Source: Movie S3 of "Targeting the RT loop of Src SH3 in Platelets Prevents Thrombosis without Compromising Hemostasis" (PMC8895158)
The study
The authors look for ways to block signalling through the platelet integrin αIIbβ3 by targeting its interaction with Src. They test a small molecule, DCDBS84, against existing antiplatelet drugs in thrombosis and bleeding assays.

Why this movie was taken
It is the integrilin arm (αIIbβ3 antagonist, 4.2 mg/kg, 30 min) of a three-movie set; the others show DMSO control and DCDBS84. An anaesthetised C57BL/6 mouse is filmed by intravital microscopy; the wall of a cremaster muscle arteriole is injured with a laser. Grey is the transmitted-light view. Green is Alexa Fluor 488 anti-CD41 (platelets); red is Alexa Fluor 647 anti-CD62P (P-selectin, activated platelets). Colour bars at right read 467-468 (green) and 489-508 (red). Single panel; printed clock 0 to about 274 s, about 0.7 s per frame if evenly spaced; whether clock zero is exactly the injury is not stated. Scale bar 10 µm.

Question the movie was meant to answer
After laser injury in an integrilin-treated mouse, where and when do platelet and P-selectin signals appear, and how do they change over time?

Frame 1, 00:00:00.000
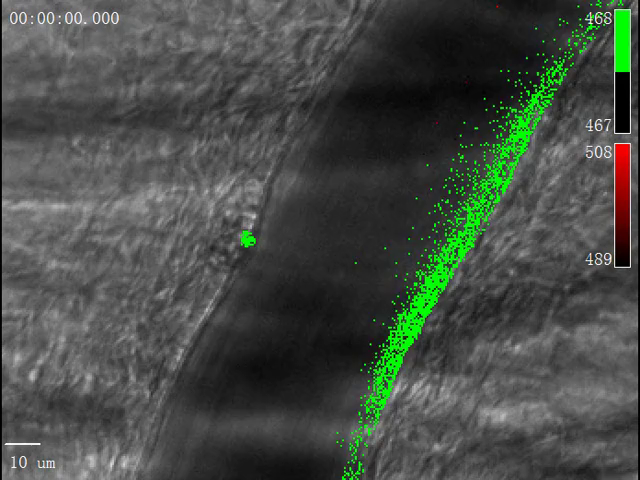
An arteriole about 50 µm wide crosses living cremaster muscle, its lumen dark with flowing blood and each side bounded by a thin wall of endothelium and smooth muscle. Red cells normally crowd the centre of the stream and push platelets toward the wall, where they can sense damage. From other work, platelets first attach through receptors such as GPIb and GPVI; thrombin and ADP then activate αIIbβ3, which binds fibrinogen and links platelet to platelet. Activated platelets also release α-granules, bringing P-selectin to the surface. Integrilin occupies the fibrinogen-binding site, so the test is whether platelets that reach the wound can still build a thrombus, and whether any of them expose P-selectin.

The wall already looks injured: on one side its outline is broken and roughened, and a compact CD41 spot about 4-5 µm across sits there, probably one or a few early-adherent platelets. P-selectin is absent from this spot, so no α-granule release is detectable yet. A speckled CD41 band lines the opposite, intact-looking wall. Platelets travelling near the wall may contribute, but its one-sidedness, together with a display that switches on across a single intensity count, makes uneven background equally plausible; it is not evidence of a thrombus.

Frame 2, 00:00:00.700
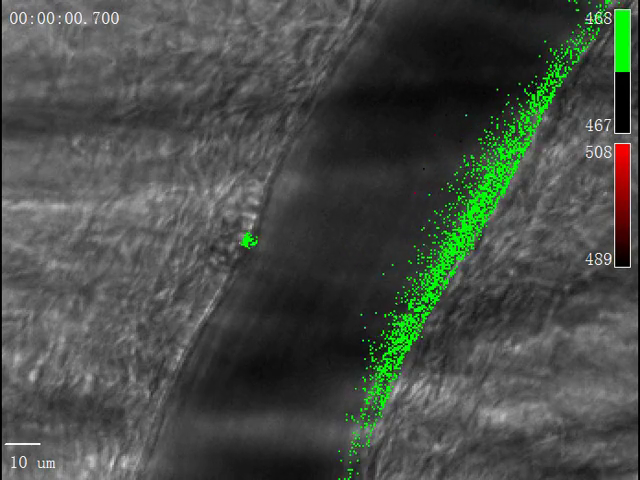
The CD41-positive spot stays at the broken stretch of wall for the whole 0.7 s, so whatever carries the signal is anchored rather than drifting past. Blood in arterioles of this size typically moves at millimetres per second, so a free platelet would have left the field in a fraction of this time. This fits one or a few platelets already tethered to the damaged wall, a step that does not require αIIbβ3 to bind fibrinogen and that integrilin should largely spare. Laser-damaged tissue can also fluoresce, so lasting signal alone does not prove platelets; growth or loss of the spot will help decide.

The spot's edge is slightly more ragged, but no clear accumulation has begun, and P-selectin shows no sustained patch there, only isolated flickering pixels in the lumen. Along the opposite wall the CD41 speckles reshuffle and spread a little, with no cluster building up, which still favours threshold-level background, perhaps mixed with passing platelets.

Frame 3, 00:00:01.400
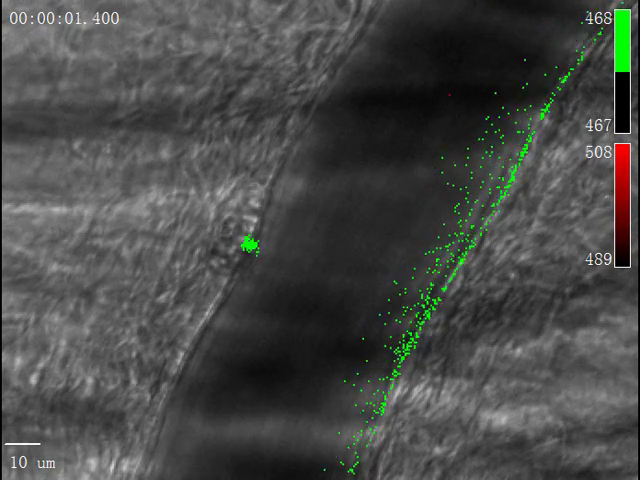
The platelets, or whatever carries the CD41 signal at the wound, are still held in place. After 1.4 s in the stream the spot remains about 5 µm across at the broken wall, perhaps a little fuller, but without a tail or a cap growing into the lumen. That fits a few tethered platelets that have not yet recruited neighbours, though it is too early to credit integrilin, since untreated thrombi also need seconds to build. P-selectin still forms no patch here, so α-granule release remains undetected.

The opposite wall has lost about two thirds of its CD41 speckle, leaving a thin, broken line and scattered points along roughly 140 µm of vessel. Adherent platelets would not be expected to detach in step over such a length in 0.7 s. The whole tissue jumps by about 0.8 µm at the same moment, so a brief change of focus probably carries the near-wall blood below a cutoff where one intensity count separates dark from lit; fewer platelets passing near the wall could contribute. This strengthens the earlier view that the band was not a thrombus.

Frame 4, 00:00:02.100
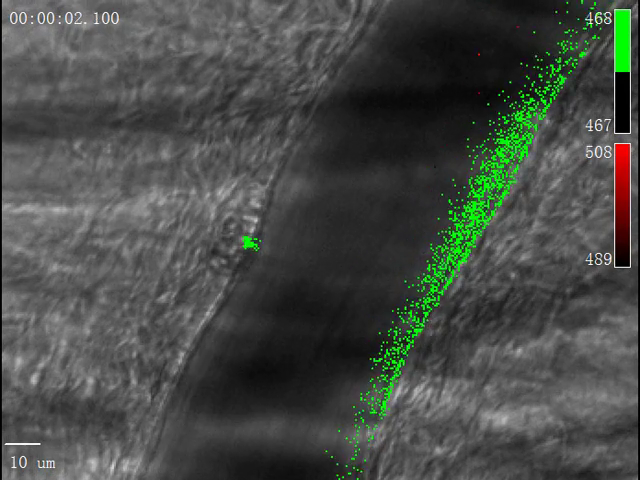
The wound has held its few tethered platelets for 2.1 s without visibly recruiting more. The CD41 spot is still 4-5 µm across at the broken wall, slightly smaller if anything, so the hint of filling at 1.4 s was within flicker. P-selectin still forms no patch, only stray pixels in the lumen, so there is no sign of α-granule release. This fits adhesion without platelet-to-platelet linking, but it is too early to credit integrilin.

Along the opposite wall, the CD41 speckle returns within 0.7 s as a dense strip about 10 µm wide. Platelets sticking one by one would not coat so long a stretch of intact-looking wall, vanish and return this fast. The strip lies in the lumen and stops sharply at the wall, so part of the signal probably comes from the blood, either labelled platelets flowing near the wall or free antibody, hovering around the display cutoff. Margination alone should favour both walls, so uneven illumination or detection probably contributes.

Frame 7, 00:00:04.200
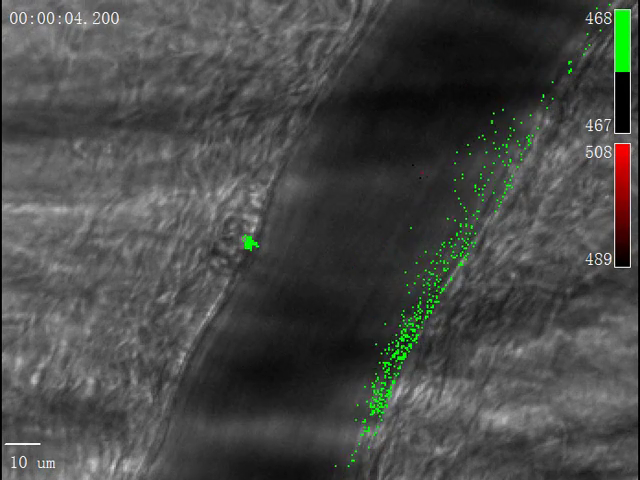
The tethered platelets at the wound still have not recruited visible neighbours. By 4.2 s the CD41 spot holds its place and its 4-5 µm width at the broken wall, its ragged edge changing only within flicker and no cap extending into the lumen. P-selectin forms no patch on it, so α-granule release remains undetected. Adhesion without aggregation is what αIIbβ3 blockade predicts, but a few seconds is still too short to separate that from a normal delay before growth.

Along the opposite wall, the CD41 speckle thins over about 2 s, but unevenly: one end of the vessel nearly empties while a stretch toward the other end stays dense. A uniform fall in background would not readily do this, so changing numbers of labelled platelets in the near-wall blood probably contribute, on top of the uneven detection suspected earlier. No fixed cluster persists there, so the signal still does not indicate adhesion to that wall.

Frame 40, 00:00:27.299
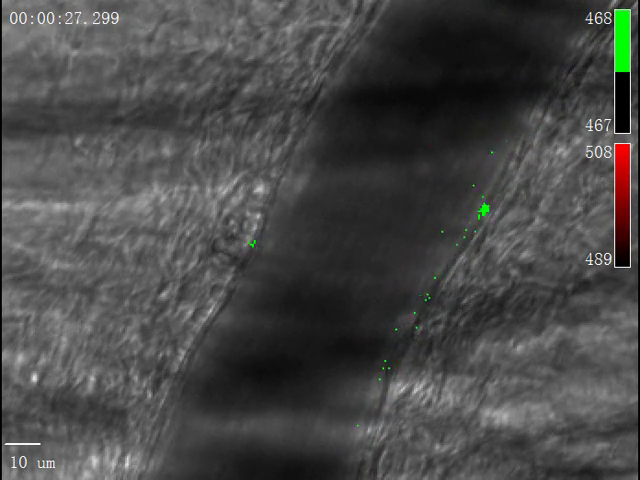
The wound has built no thrombus by 27 s; its CD41 signal has shrunk instead. The spot narrows gradually from 4-5 µm to about 2 µm, and P-selectin still forms no patch, so α-granule release remains undetected. In other laser-injury work, untreated arterioles usually carry a growing platelet mass by this time, so the lack of growth now fits αIIbβ3 blockade better than a simple delay. A few platelets may have let go without fibrinogen bridges to hold them, but a lone platelet would vanish abruptly. The slow fade also suits bleaching of the label or of laser-damaged tissue, which weakens the earlier reading of the spot as tethered platelets.

Near the opposite wall, CD41 speckle dwindles to scattered points, probably as background or bleaching drops below the cutoff. A compact cluster about 3-4 µm across now appears there, absent 3.5 s earlier. A fast platelet would probably smear, so this may be one or a few platelets rolling or briefly caught; whether it stays will tell.

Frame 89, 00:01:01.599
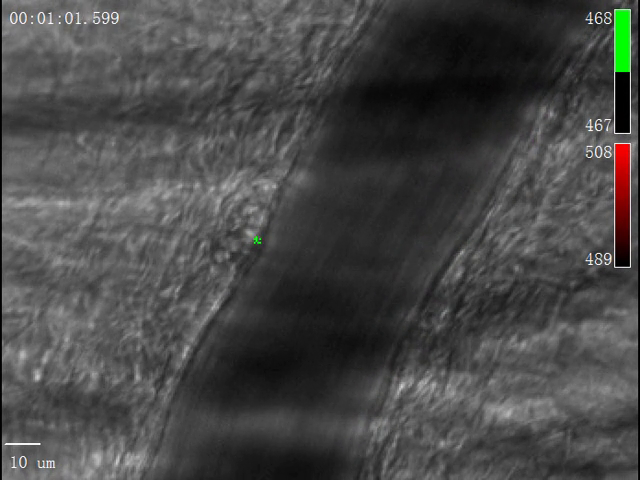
The wound still carries no thrombus a minute into the recording, and the lumen stays wide open, with faint lengthwise streaks that fit blood still flowing past. The CD41 signal at the damaged wall falls to scattered points and is mostly below the cutoff from 50 to 55 s, then returns at the same place at 56 s as a patch about 2 µm wide. The walls and rounded profiles sharpen abruptly at that same moment, so refocusing probably restored a source that had never left. Part of the earlier fade was therefore probably defocus, not platelet loss. The source may be a residual platelet or fluorescent damaged tissue. No P-selectin patch forms, though so few platelets would give little signal.

The cluster near the opposite wall is gone 0.7 s after it appeared. Another, about 4 by 6 µm, appears within 3 µm of that place at 36 s and is equally brief, so these are probably passing or momentarily slowed platelets. Neither gathers neighbours, as αIIbβ3 blockade predicts, but a mild injury could look the same.

Both walls also bow inward slightly, by about 2 µm in total, some 15 µm along the vessel from the wound. This may be early smooth-muscle constriction, but it is small.

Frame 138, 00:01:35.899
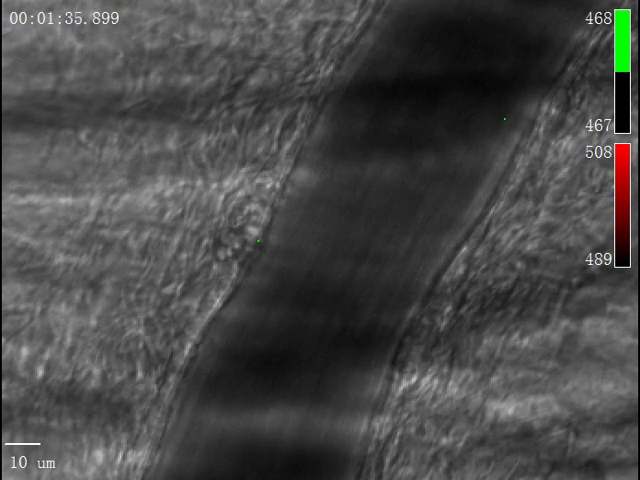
The wound still recruits no lasting platelets, and blood keeps flowing through an open lumen. The CD41 signal at the damaged wall stays on throughout these 34 s, flickering between a patch about 2 µm wide and a single point, as it is at 96 s. A weak, fixed source near the cutoff explains this better than stepwise platelet loss. It sits at or just outside the wall's edge, among rounded profiles in the disrupted tissue. That fits fluorescent damaged tissue or a platelet lodged in the wound better than a thrombus in the stream. No P-selectin patch forms.

Near the opposite wall, loose CD41 clusters appear in three successive moments from 77.0 to 78.4 s. The first is about 12 µm long and stretched along the vessel, and the next two lie about 5 and then 10 µm farther along. They may be one slowly moving platelet or several passing ones. None stays, as αIIbβ3 blockade predicts, though the strength of the injury remains untested here.

The vessel continues to narrow slowly about 15 µm along from the wound, by some 3 µm out of 55 µm since the start. Focus is steady over this stretch, so real inward wall movement is likely, possibly local smooth-muscle constriction.

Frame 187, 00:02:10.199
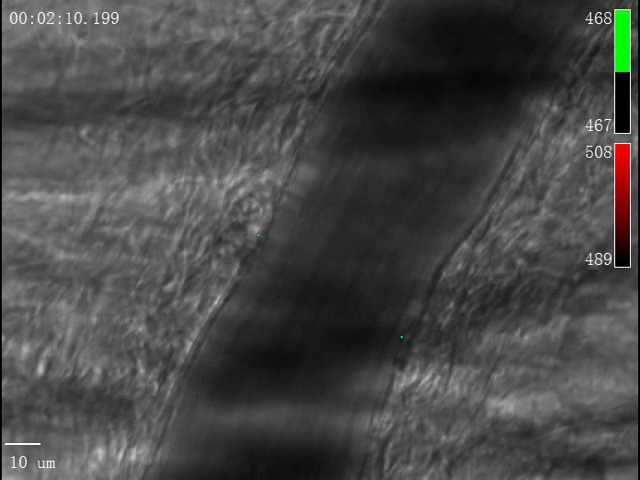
The injured arteriole builds no platelet mass to 130 s, but it does narrow. About 15 µm along the vessel from the wound both walls have moved inward, closing the lumen by 4-5 µm out of about 55 µm since the start, while the vessel on the other side of the wound changes by 1 µm or less. Such slow, local inward movement fits smooth-muscle constriction near the injury, although swelling of the wall could contribute and nothing here reports muscle activity.

The CD41 signal in the damaged wall keeps fading, from a patch about 2 µm wide to one or two points that drop out in some moments. It keeps returning to the same site, so it probably marks a residual trapped platelet or fluorescent damaged tissue. At 101 s a CD41 cluster about 5 by 6 µm, as large as the first wound spot, flashes at the opposite wall and is gone 0.7 s later, probably platelets passing or briefly slowed.

P-selectin forms no patch. In untreated laser injuries it marks a core at the wound (PMC13004377), and in the DMSO movie of this study it appears at about 90 s. Its absence here probably reflects too few retained platelets and does not show that the drug prevents activation.

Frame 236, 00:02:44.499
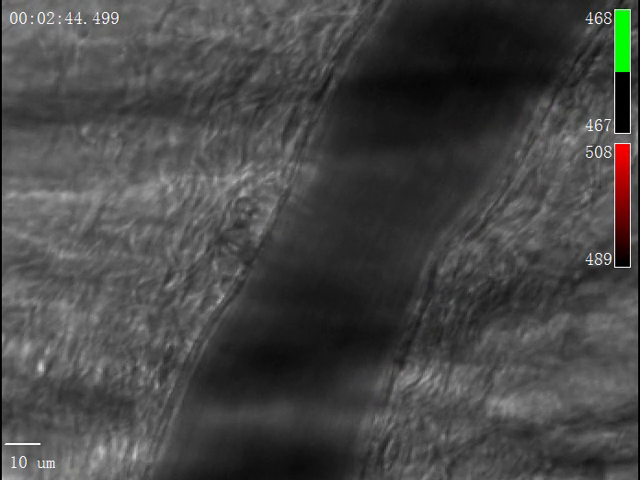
The wound's CD41 source keeps flickering as one to a few points until 156 s, then drops below the cutoff at 157 s, exactly when the walls and rounded profiles change sharpness between one moment and the next. The source had already weakened, as bleaching or loss of label would produce, but defocus probably caused the final disappearance, so it does not show that a trapped platelet detached. P-selectin still forms no patch.

Labelled platelets probably still pass. A CD41 cluster about 2-3 µm long sits just inside the injured-side wall, roughly 25 µm from the wound, at 135-136 s. Weaker signals return to that stretch at 140 s and again at 148-150 s, so this may be repeated brief contacts or one weakly labelled platelet near the cutoff. At the opposite wall, a tiny point at 159 s and a 2 µm cluster at 164 s are each present for a single moment. None of these sites builds up, which fits αIIbβ3 blockade, with a mild injury as an alternative.

The narrowing beside the wound deepens to about 6 µm by 154 s, before the focus change, and the opposite wall becomes kinked there. The lumen remains wide open, so this is constriction or wall swelling without occlusion.

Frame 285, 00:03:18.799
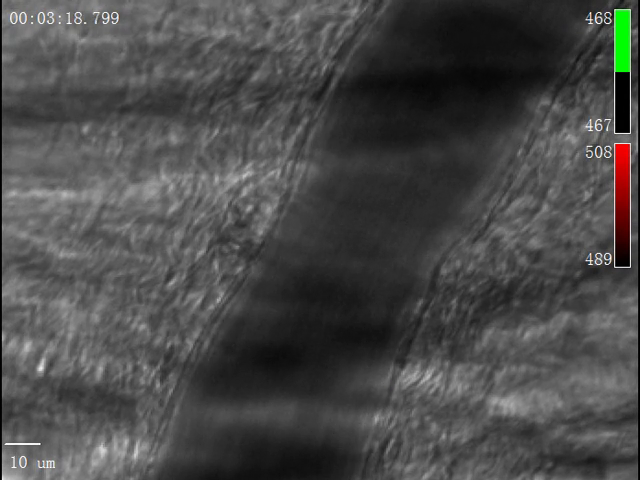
The arteriole shows no delayed thrombus by 199 s. CD41 stays undetectable at the wound throughout these 34 s, although the focus has not returned to the earlier level, so a weak trapped source could be hidden. Non-occlusive thrombi in untreated arterioles grow fast, then shrink and stabilise (PMC13004377), and the DMSO thrombus of this study is largest at about 70-85 s. The usual window for growth has therefore probably passed. That makes slow recruitment less likely than failed or never-triggered aggregation, and αIIbβ3 blockade and a mild injury both still fit.

One CD41 signal about 1-2 µm across holds its place at the opposite wall from 181 to 182 s, roughly 60 µm from the wound, and is then gone. It could be a platelet touching the wall for about a second or a fluctuation at the cutoff, but it gathers no neighbours. P-selectin forms no patch, and with no retained platelets detected this says little about α-granule release.

The vessel remains about 6-7 µm narrower beside the wound than at the start, with no clear further change. The rounded profiles persist in the damaged wall, and their changing sharpness fits a small focus shift better than repair.

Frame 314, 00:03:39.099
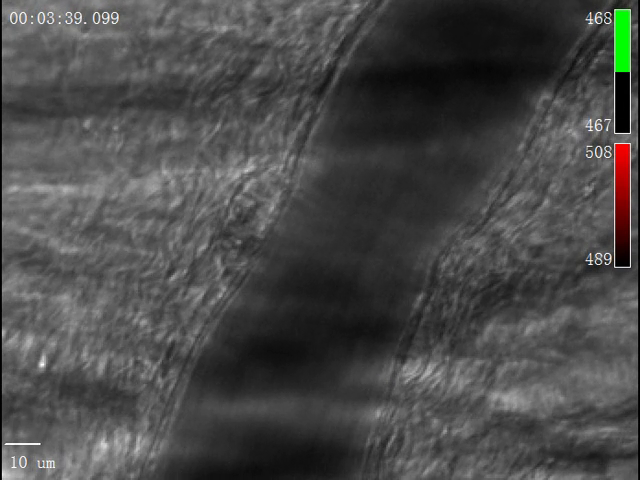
The arteriole stays quiet to 219 s, with no platelet mass at the wound and no P-selectin patch. CD41 is undetectable throughout these 20 s, and even the brief contacts seen earlier along the walls are missing. Platelets have probably not left the blood. More likely the label has bleached or the focus has drifted, so that single passing platelets fall below the cutoff. A sizeable thrombus should still show, so the lack of build-up stands, with αIIbβ3 blockade and a mild injury both still possible.

The lumen neither closes further nor recovers: it stays roughly 6-7 µm narrower, about 15 µm along from the wound, than at the start. Activated platelets release thromboxane A2 and serotonin, which can constrict arteriolar smooth muscle, but so few platelets are retained here that damage to the endothelium or muscle itself is at least as likely a trigger. The movie does not report either. The rounded profiles remain in the damaged wall, and the slight changes in wall sharpness and position fit small tissue movement or refocusing better than repair.

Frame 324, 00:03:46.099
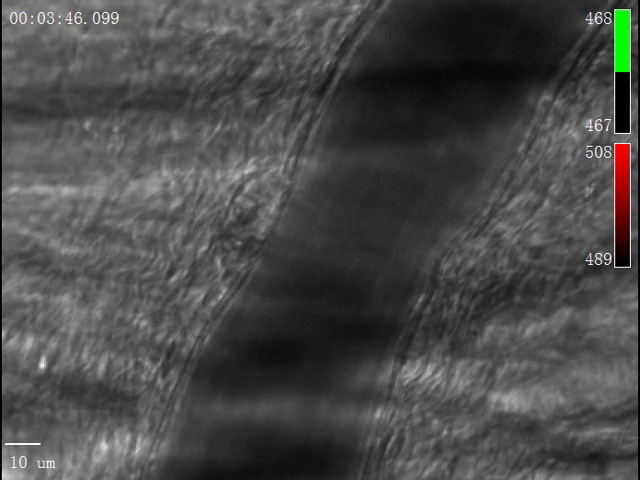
The arteriole does not visibly change over these 7 s: no platelets collect at the wound, and the lumen stays open, still narrowed beside the wound. CD41 and P-selectin are undetectable at every moment, 0.7 s apart. A platelet held at the wall for more than a second or so, and bright enough to pass the cutoff, should therefore have been caught. Faster passages could still be missed, and a bleached label or drifted focus could hide single platelets.

Faint lengthwise streaks in the lumen fit blood still flowing past, so the wound is probably still supplied with platelets and the lack of build-up is unlikely to reflect stalled flow. Retention or linking seems to be what fails, as αIIbβ3 blockade predicts, although a mild injury remains possible. The wall outlines shift by only a micrometre or two between moments, which fits pulsation, tissue movement or refocusing, not a further step of constriction. The rounded profiles remain in the damaged wall, with no visible repair.

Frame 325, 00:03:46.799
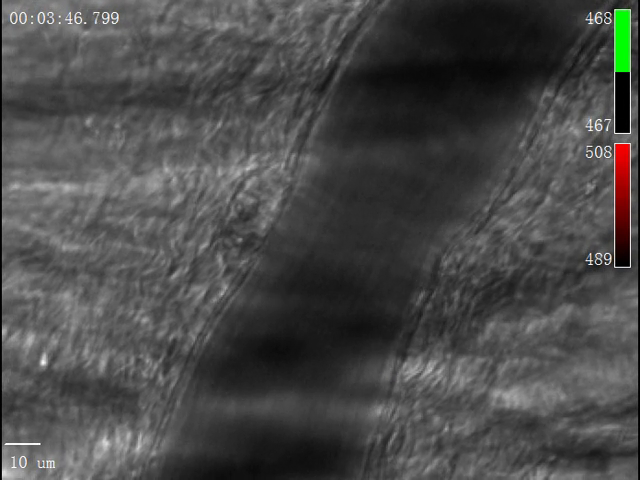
The arteriole does not visibly change over these 0.7 s. No platelets are retained at the wound, and CD41 and P-selectin stay undetectable at both walls. The lumen remains fully open, so no thrombus or occlusion is developing at almost 227 s.

The walls and the neighbouring muscle shift by about a micrometre or less, without clear narrowing between the walls. That fits pulse-driven or breathing-driven tissue movement, perhaps with slight refocusing, and gives no sign of smooth-muscle constriction. The rounded profiles in the damaged wall sharpen a little but keep their place, which is too fast and too small a change to be repair.

So short an interval adds little to the choice between αIIbβ3 blockade and a mild injury.

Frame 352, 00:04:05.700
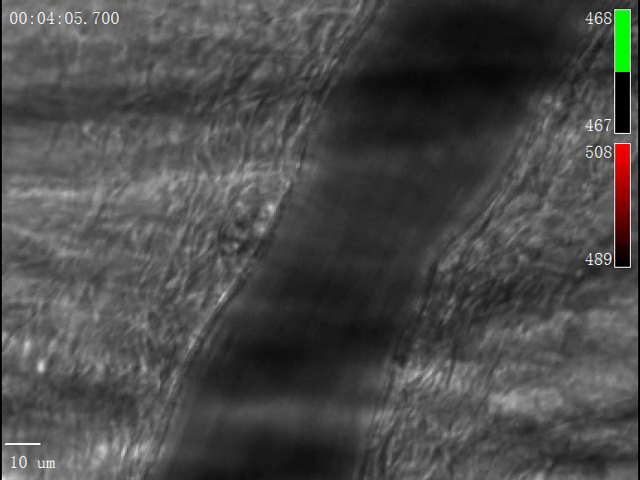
The injured arteriole still builds no platelet mass at 246 s, and P-selectin forms no patch. CD41 appears only as single faint points: at the opposite wall at 229 and 243 s, and once at the wound at 243 s. The wound point lies at the old site beside the rounded profiles and shows just as those profiles become sharp again. The source lost from view earlier was therefore probably hidden by focus and is still embedded in the wall, much weakened, as a trapped platelet or fluorescent damaged tissue. A new platelet landing there is possible but less likely.

The wall's appearance changes mostly after 236 s: its double outline turns partly into a single bright edge and the rounded profiles become clearer. This builds over several seconds, so slow tissue drift or refocusing onto another level of the curved wall explains it better than a heartbeat or breath, and it does not show repair or new cells arriving.

The lumen is still about 7 µm narrower, some 15 µm along from the wound, than at the start. The narrowing was there before this focus change and survives it, so it is probably real wall movement, possibly smooth-muscle constriction.

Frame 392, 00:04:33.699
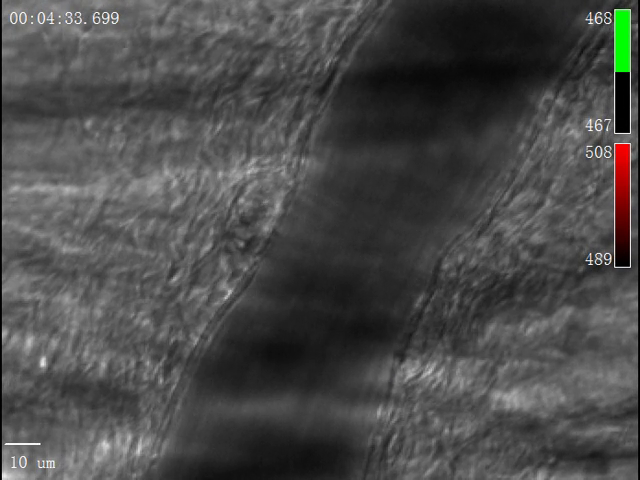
The arteriole reaches the end of the recording, about 274 s, with no thrombus, and P-selectin is undetectable. CD41 shows as a small point at the wound at 246.4 s, just after the last moment, and as one faint point at the opposite wall at 268 s; neither grows. Bleaching or defocus could hide single platelets, but late build-up of a platelet mass is not occurring.

The wall's appearance at 246 s largely reverses: its double outline returns beside the wound and the rounded profiles blur again, which fits tissue movement or refocusing. The narrowing does not reverse with it. The lumen remains 7-8 µm narrower, about 14%, some 15 µm along from the wound, so local constriction or wall swelling is a lasting response here.

Across the movie, a small CD41 signal fades at the wound and brief contacts never grow, whereas the DMSO arteriole of the same study builds a thrombus within about 15 s. Failed fibrinogen bridging under αIIbβ3 blockade probably explains the difference, though one vessel per treatment cannot exclude a milder injury. The missing P-selectin cannot show that integrilin blocks α-granule release, because few platelets were retained to report it.

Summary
When an arteriole wall is injured, platelets attach through surface receptors, then activate αIIbβ3, which binds fibrinogen and links them into a thrombus. Activated platelets also expose P-selectin from α-granules. Integrilin blocks the fibrinogen-binding site, so adhesion can occur while aggregation should fail; in another laser-injury study the same drug (eptifibatide) was used to block platelet accumulation (PMC5321760).

The wall is already disrupted at 0 s and carries a CD41 spot 4-5 µm across. It shrinks to about 2 µm by 27 s, is mostly lost around 50-55 s, returns with refocusing at 56 s, then fades to flickering points. It disappears with a focus change at 157 s and shows faintly again at 243-246 s. The speckled CD41 band along the opposite wall mostly fades by 27 s and is probably near-wall blood signal at the display cutoff. Brief clusters at about 27, 36, 77-78, 101, 135-136 and 164 s never grow. P-selectin forms no patch.

The lumen remains open to 274 s but narrows slowly, by 7-8 µm out of about 55 µm, near the wound.

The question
Mostly. CD41 appears at the wound from 0 s, fades over the first half-minute and persists as a weak fixed source, while the opposite-wall band is confined mainly to the first seconds. P-selectin shows only stray pixels, never a sustained patch.

The DMSO movie of the same study shows what is missing: CD41 appears at the wall by about 6 s, forms a large thrombus that is biggest at about 70-85 s, and gains a P-selectin patch from about 90 s. The DCDBS84 vessel also builds a thrombus, with P-selectin. Those movies use CD41 cutoffs of 741 and 799 counts, against 467 here, so a comparable mass would not have been hidden unless camera settings differed greatly.

Failed fibrinogen bridging under integrilin is therefore the likely cause, but one vessel per treatment cannot exclude a milder injury. Bleaching, focus changes and a one-count CD41 display could hide single platelets, and too few were retained to judge α-granule release.

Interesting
1. The arteriole narrows locally. About 10-25 µm along the vessel from the wound, both walls move inward by some 2 µm in total at 60 s, 4-5 µm at 130 s and 7-8 µm (about 14%) at the end, while the vessel 18-38 µm on the other side changes by about 1 µm or less. It proceeds gradually between focus changes and does not reverse with them, so I am fairly confident it is real. Smooth-muscle constriction is my guess; wall swelling could contribute. Test with z-stacks, sham-injured vessels and a smooth-muscle calcium reporter, with or without a vasodilator.

2. The fading CD41 source moves inward with the damaged wall by about 3 µm, and its two abrupt changes, at 56 and 157 s, coincide with focus changes. It is therefore probably embedded in the wound: a trapped platelet or fluorescent damaged tissue. I am fairly sure it is fixed but unsure what it is. Test with unlabelled or platelet-depleted mice, an isotype control and a second platelet label.

3. Small CD41 clusters appear near the walls, mostly for one moment and sometimes for one or two seconds. They may be platelets making contacts that αIIbβ3 cannot stabilise, or simply passing. Confidence is low. Test with faster imaging, a wider intensity display and GPIb blockade, comparing contact times with untreated mice.

